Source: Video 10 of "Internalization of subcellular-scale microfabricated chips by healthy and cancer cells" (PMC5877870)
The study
The authors microfabricate silicon-based test chips ("tags"), about 1.5 µm thick and in four lateral sizes, as non-functional models of wireless cell trackers. Each tag has two stacked spiral aluminium coils encased in silicon oxide. They add tags to cultures of several cancer cell types and normal fibroblasts, and follow tags and cells by microscopy. The tags have no special coating and no transfection reagent is used.

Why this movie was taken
It is one of the examples for the human colorectal cancer line HCT116, here with the largest tag size, 9 × 21 µm. The cells are live, in DMEM medium at 37 °C and 5% CO2 in a glass-bottomed chambered slide, with about one tag per five cells. Single-panel bright-field time-lapse on a Nikon scanning disk confocal microscope; no fluorescent marker is shown. The tag is the elongated dark object with concentric coil lines. Scale bar 5 µm (lower left). A clock at lower right starts at 0; its last reading is hard to read, apparently a little over 1 h. The frame interval is not stated.

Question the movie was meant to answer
How do colon cancer cells and a tag of this size behave towards each other over time, and does a cell take the tag up?

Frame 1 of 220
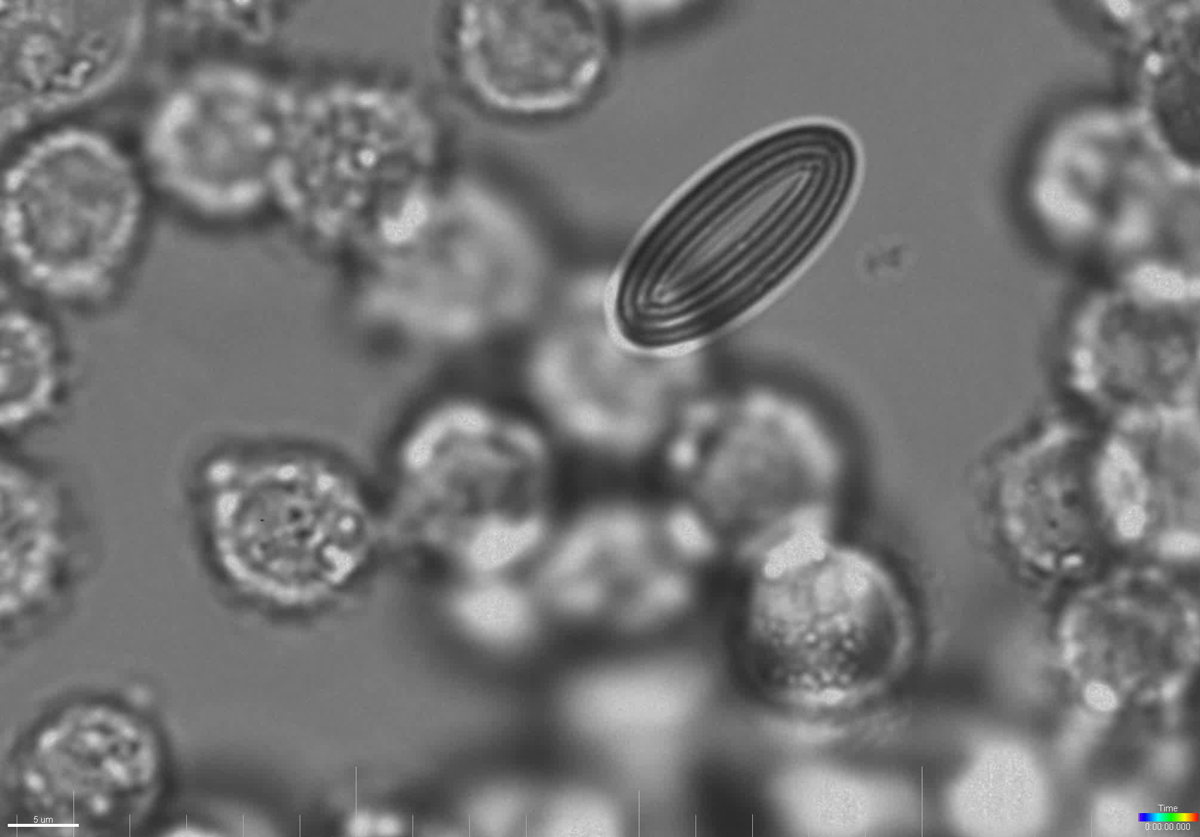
HCT116 cells are epithelial cells from a colorectal carcinoma. They normally settle on glass, spread on integrin adhesions and gather into islands joined by E-cadherin. They are not professional phagocytes, but many epithelial and cancer cells can take up particles by pushing actin-driven membrane over them. Engulfing this 9 × 21 µm tag is a severe test: the rounded cells here are only about 10 µm across, so the tag is roughly twice as long as a cell is wide. A cell would have to adhere to the oxide surface, spread along it and supply a great deal of membrane, probably from surface folds and internal stores. With no coating or transfection reagent, any attachment must rely on the cell's own adhesion, perhaps through adsorbed serum proteins.

At the start most cells are still round, singly or in loose clusters at different heights, which suggests recent seeding and weak attachment; one at the upper left edge looks flatter. Several have granular cytoplasm and knobbly surfaces, possibly blebs. The tag lies face-on with its coils sharp and its outline bare. Its lower end overlaps a blurred cell at another depth, so contact is uncertain, and no cell is visibly wrapping it. Uptake has not visibly begun.

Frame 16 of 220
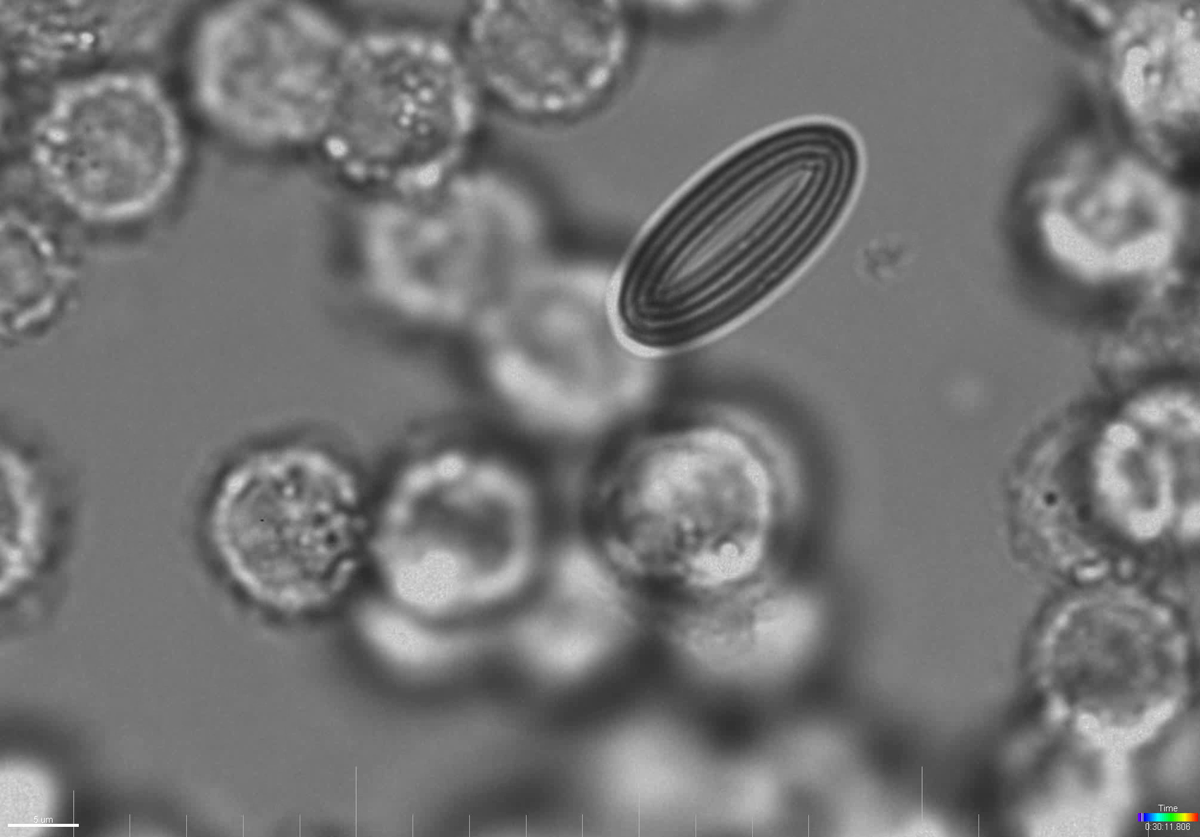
The HCT116 cells spend this half hour (the clock reads about 0:30) mainly finding one another, not the tag. The round cells shift by up to about a cell diameter in different directions while the tag and a nearby fleck barely move, so stage drift cannot explain it. One granular cell first swings away from the central cluster, then returns and ends up overlapping a neighbour at another depth. The cell left of the cluster has closed its gap with the next cell, and three near the top now touch.

Such loosely held cells probably move by cortical contraction, brief protrusions and passive jostling. E-cadherin may then stabilise their contacts, although bright-field cannot show adhesion.

The blurred cell under the tag's lower end has slid slightly away, reducing their overlap without dragging the tag. That argues against strong attachment so far. The tag's coils and outline remain clear, with no visible wrapping.

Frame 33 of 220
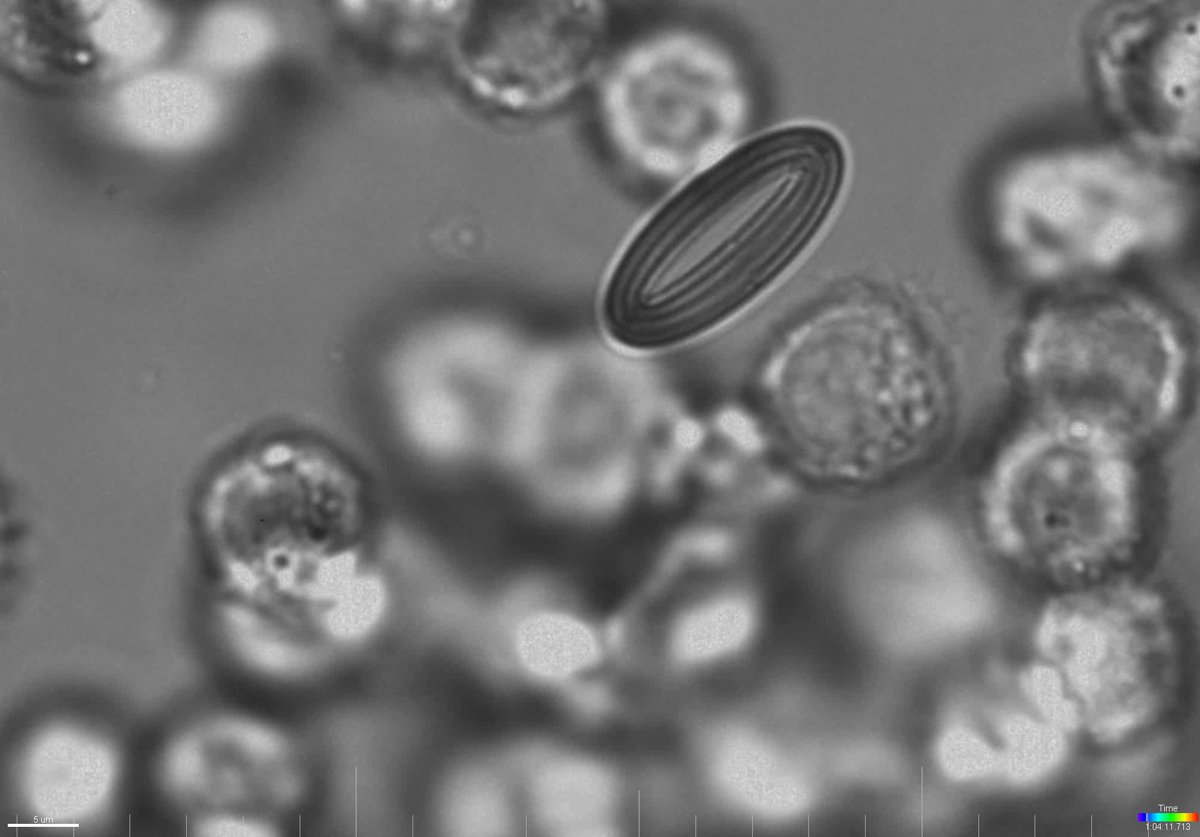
An HCT116 cell has now found the tag. A round cell came down from the upper group, met the tag's long upper-left flank partway through this interval and has stayed there, while the blurred pair near its lower end drew away and then slid partly back. Persistent contact suggests weak adhesion, perhaps through adsorbed serum protein, but the cell could simply be resting there. The coils look less even than before, so the tag may be tilted slightly; its outline remains clear, with no wrapping visible.

Meanwhile the granular cell from the central cluster has moved toward the tag's other side and grown wider, and a fine, ruffled fringe extends from its outer edge. This is probably actin-driven protrusion as integrins grip the glass, a shift from jostling to active crawling. The fringe has reached where the small fleck lay, and the fleck is no longer distinct.

Elsewhere, cells keep clustering and overlapping. The clock reads about 1:04 here, so the full movie probably spans several hours.

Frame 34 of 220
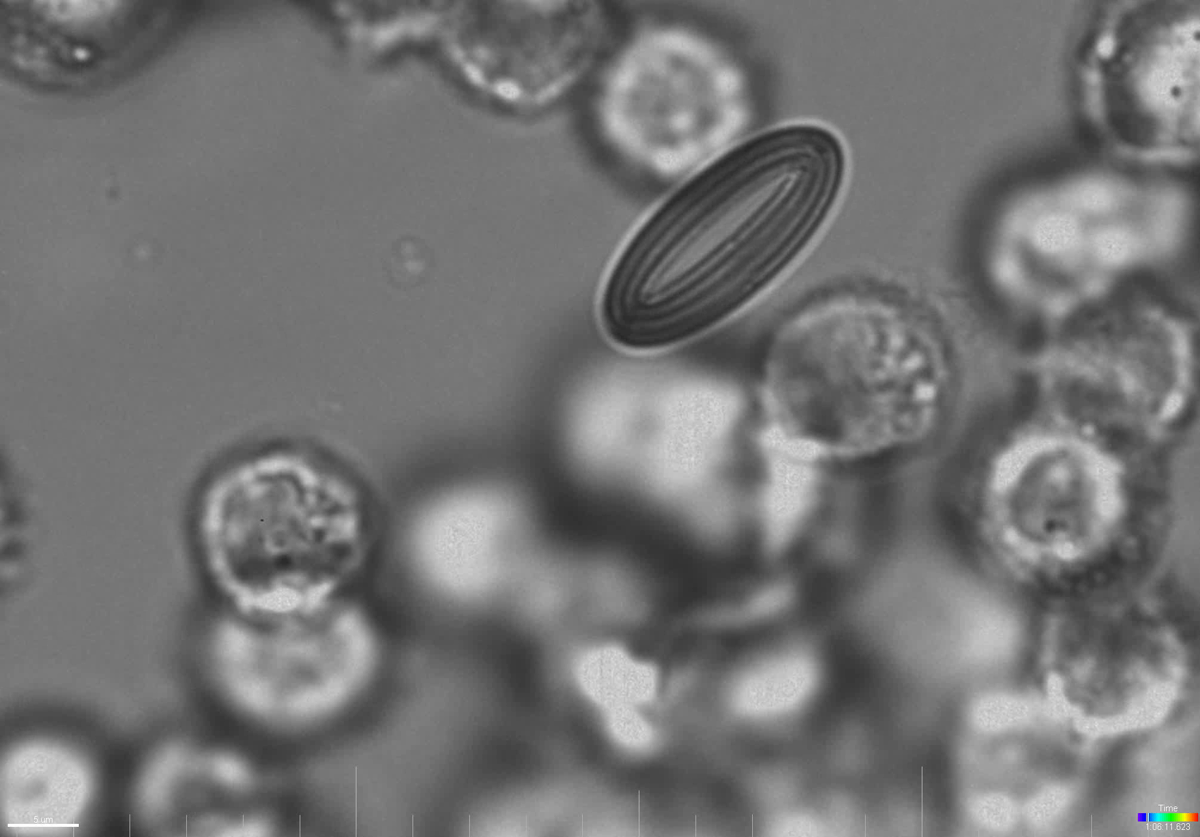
The HCT116 cells now separate into two populations: some anchored near the glass, others loosely held above them. In about two minutes, much of the blurred cluster below the tag shifts several micrometres and rearranges, with its lower cells moving the same way. A blurred clump at the upper left leaves the field, uncovering a granular cell that stays put. Such a sudden, partly shared shift is faster than epithelial crawling usually is. Medium flow or cells rolling over one another is more likely, so my earlier emphasis on cortical contraction and protrusion probably overstated active movement for these upper cells.

The tag stays sharp and in place, which argues against stage drift or refocusing. The cell at its upper flank also holds through this disturbance, modestly strengthening the case for adhesion to the tag or the glass beneath. The granular cell keeps its ruffled fringe, consistent with attachment. The tag's outline remains bare, with no visible uptake.

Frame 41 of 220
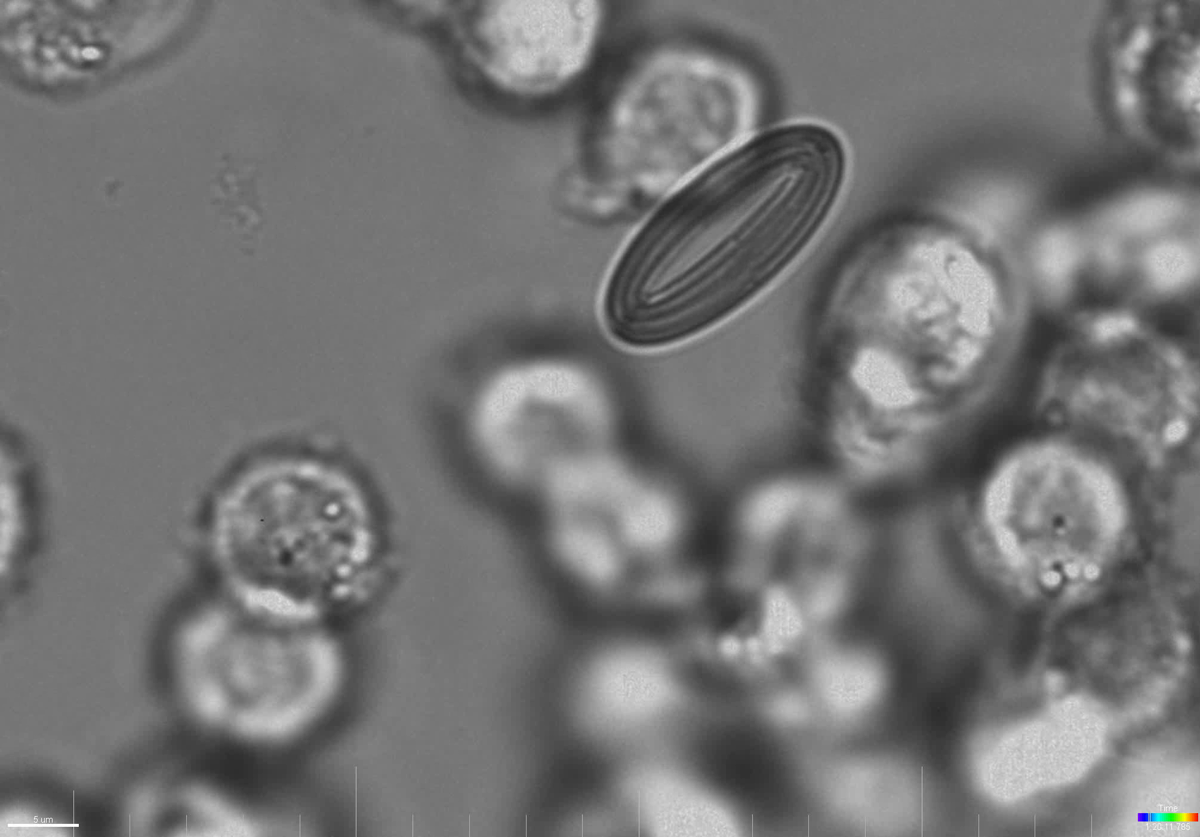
The HCT116 cells are testing the tag and one another with contacts that mostly do not hold. Over about 14 minutes (clock about 1:20), the cell on the tag's upper flank slides along it and back without leaving, then shows a small lobe beside the tag's edge. This may be an early protrusion or a bleb; it is too new to call spreading. A blurred pair swings under the tag's lower end and away again without dragging it.

The granular cell shifts away from the tag and loses its distinct fringe, so I probably overstated its grip on the glass. A bright bridge linking it to the lower cluster stretches, thins and appears to part; one end draws up into a lobe against the granular cell, while the rest gathers into a rounder body below. This fits a cell-cell tether pulled out and recoiling under cortical tension, though overlapping cells could mimic it. The tag's outline remains bare, with no visible uptake.

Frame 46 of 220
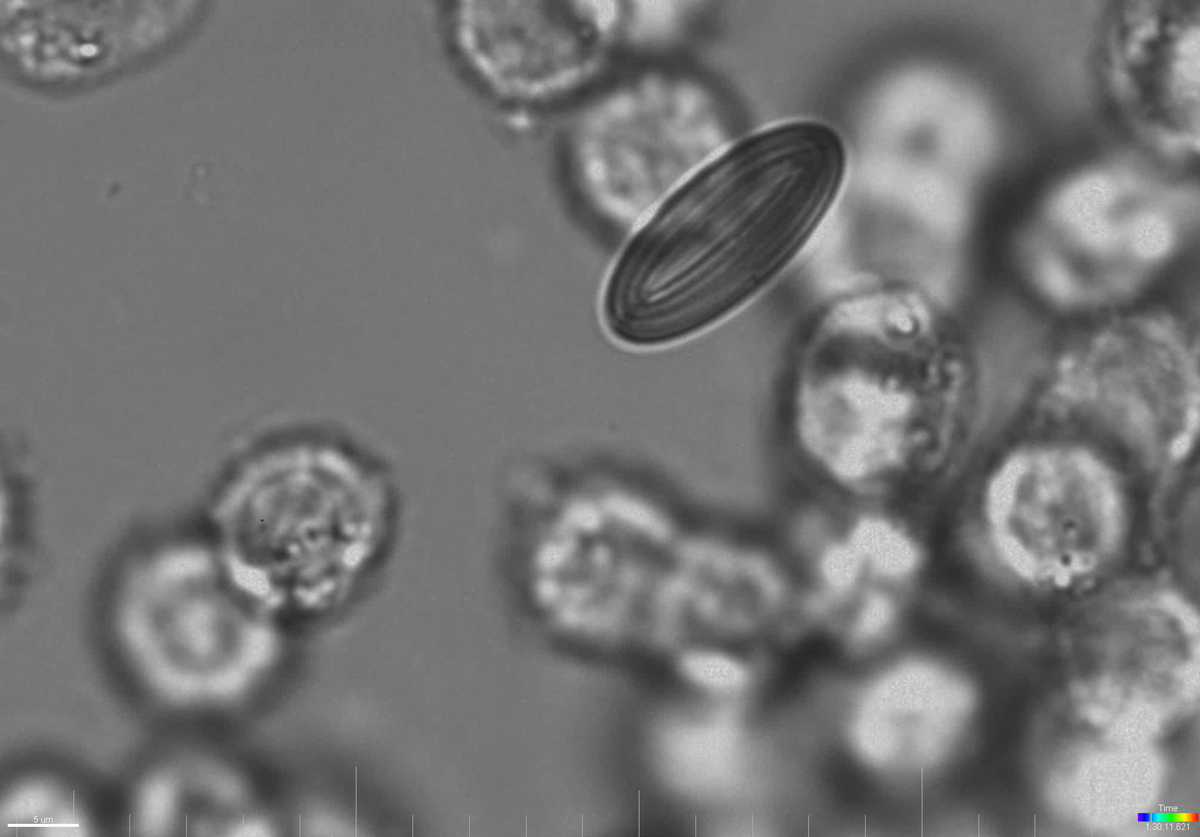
The cell on the tag's upper flank is keeping contact without spreading over it. Over about ten minutes (clock about 1:30), its side lobe draws back within the first few minutes, so it was more likely a bleb or transient protrusion than the start of engulfment. The rounded cell then shifts a few micrometres along the flank and back, still touching. The coils beside it become mottled, probably because part of the cell now lies under or over the tag; bright-field cannot tell which. The tag's outline remains largely clear and its position fixed, so uptake is not evident.

The granular cell becomes more compact and slides about 4 µm along the tag's opposite side, keeping its distance from that flank; cortical tension outweighing weak adhesion would explain both. Its passage uncovers a second party: two blurred, touching cells that come to rest together against the same flank, higher than the tag. Below, another pair moves away together and sharpens, suggesting it is settling toward the tag's level, while at the left a cell pivots around its partner without separating. Cell-cell contacts are proving more durable here than most contacts with the tag.

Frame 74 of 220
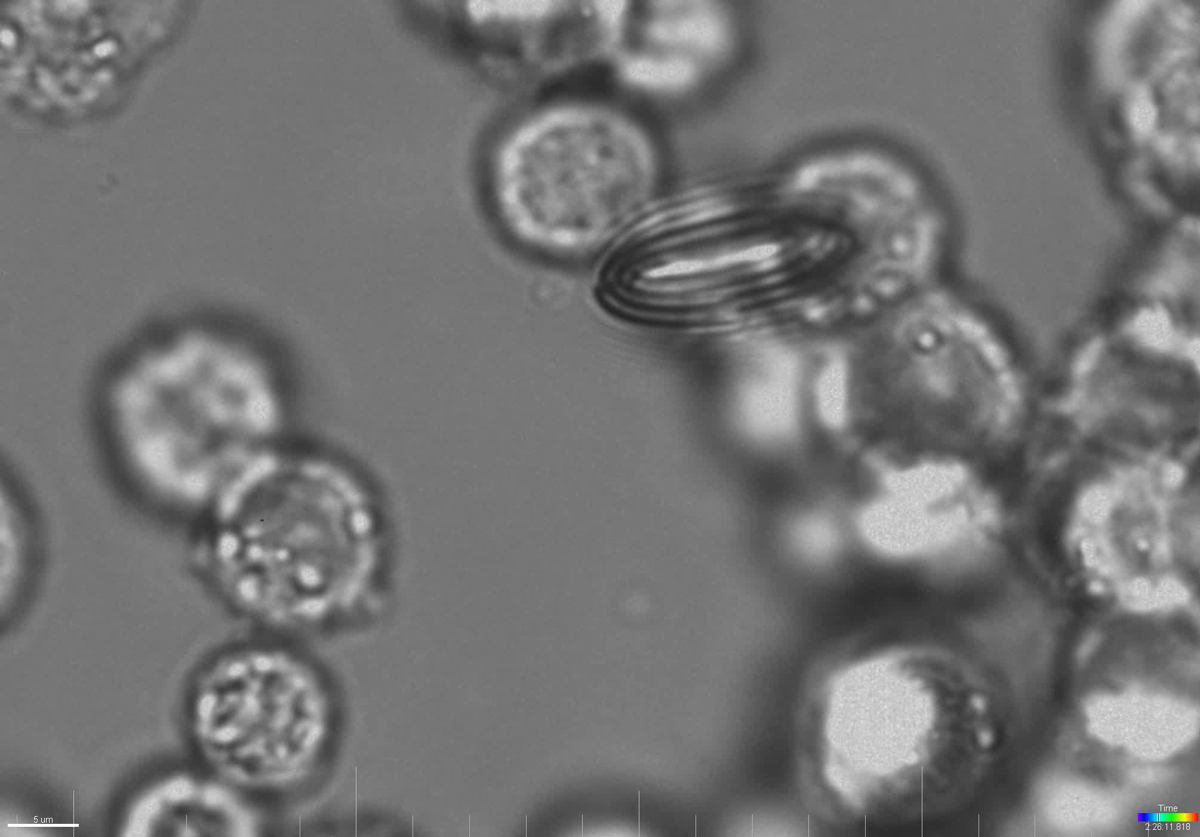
The HCT116 cells now rock and then turn the tag, and the cells responsible are the blurred pair that settled on its opposite flank. At about 1:36–1:42 the pair crowds the far end and the coils there blur and fringe, so that end briefly tilts in depth; the tag falls flat again as the pair slides across it. From about 1:48 the two cells straddle the tag, one against the opposite flank and the other beyond the upper side, still joined. By 2:12 both sit at the far end, and this time the tag does not settle back: by 2:26 its far end has swung about 30° around the end nearest the original flank cell, with fringed, uneven coils showing that it is tilted as well. The upper cell of the pair overlaps the far end. It probably adheres and pulls through cortical actomyosin, though wedging beneath or crowding could also pivot the tag. The coils remain visible, so this looks like capture or lifting, not demonstrated engulfment.

The original flank cell briefly separated from the tag and then returned, so I overstated its hold; that contact is reversible. The granular cell travels nearly two cell diameters away from the tag. At the left, the pivoting pair stays together and a third cell joins from below, extending a chain.

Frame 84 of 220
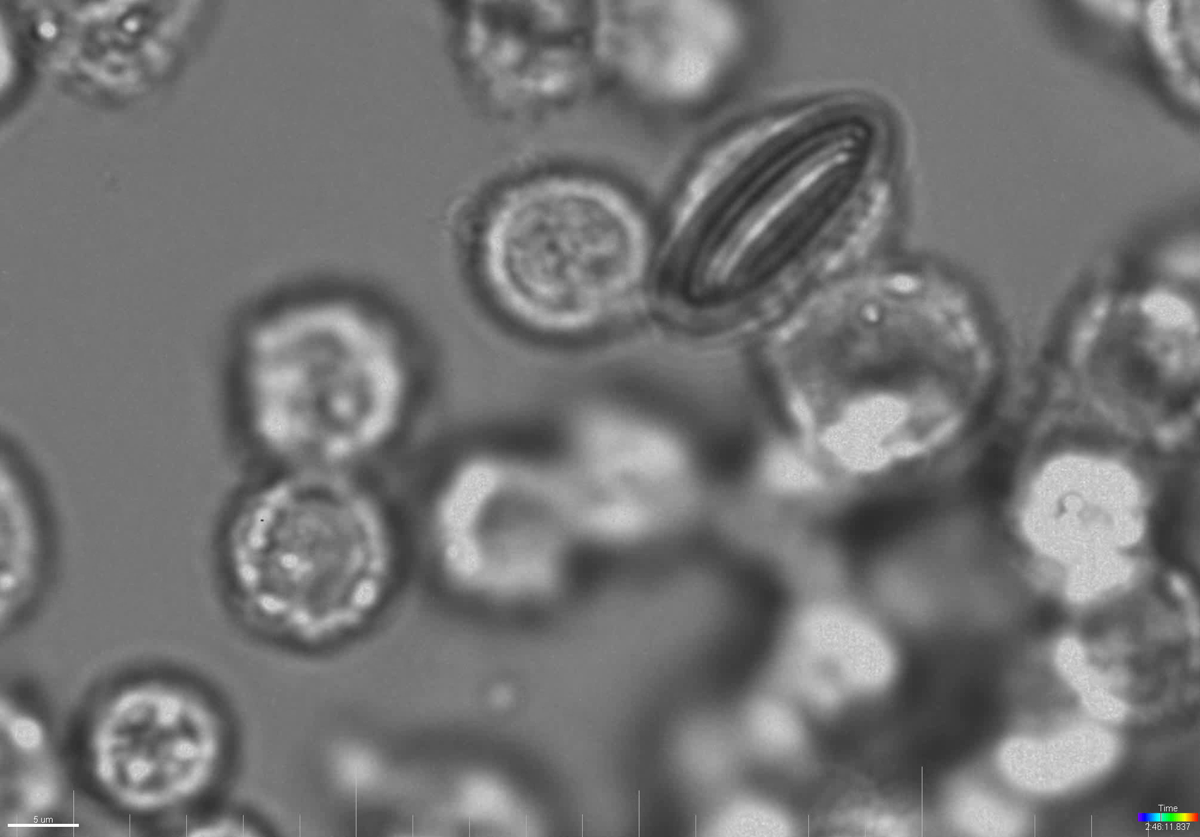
The rounded HCT116 cell that settled at the tag's far end now appears to be engulfing it. Within the first few minutes the cell extends along the tag's upper flank, and a faint rim appears around the near end. By 2:46 a continuous, elongated cell outline encloses the coils, with granular cytoplasm along the lower flank. The swing of the far end stops at about 2:28 and then reverses: over the next 18 minutes tag and cell turn back together by roughly 35–40°, to about the tag's original angle. The reversal coincides with the cell spreading along the tag, so the tag now moves as the cell's cargo, and the stiff chip seems to stretch its round host lengthwise.

Actin-driven membrane advancing over adhesive contacts, like phagocytosis, probably drives this, with cortical tension turning the tag. A cell pressed flat above or below it could look similar, so complete internalisation is unproven.

The host's partner in the arriving pair, which now looks the larger cell, stays against its lower side throughout. The original flank cell remains a neighbour, touching the tag-bearing cell's near end. At the left, the third cell separates while the original pair holds, so I overstated that chain's stability.

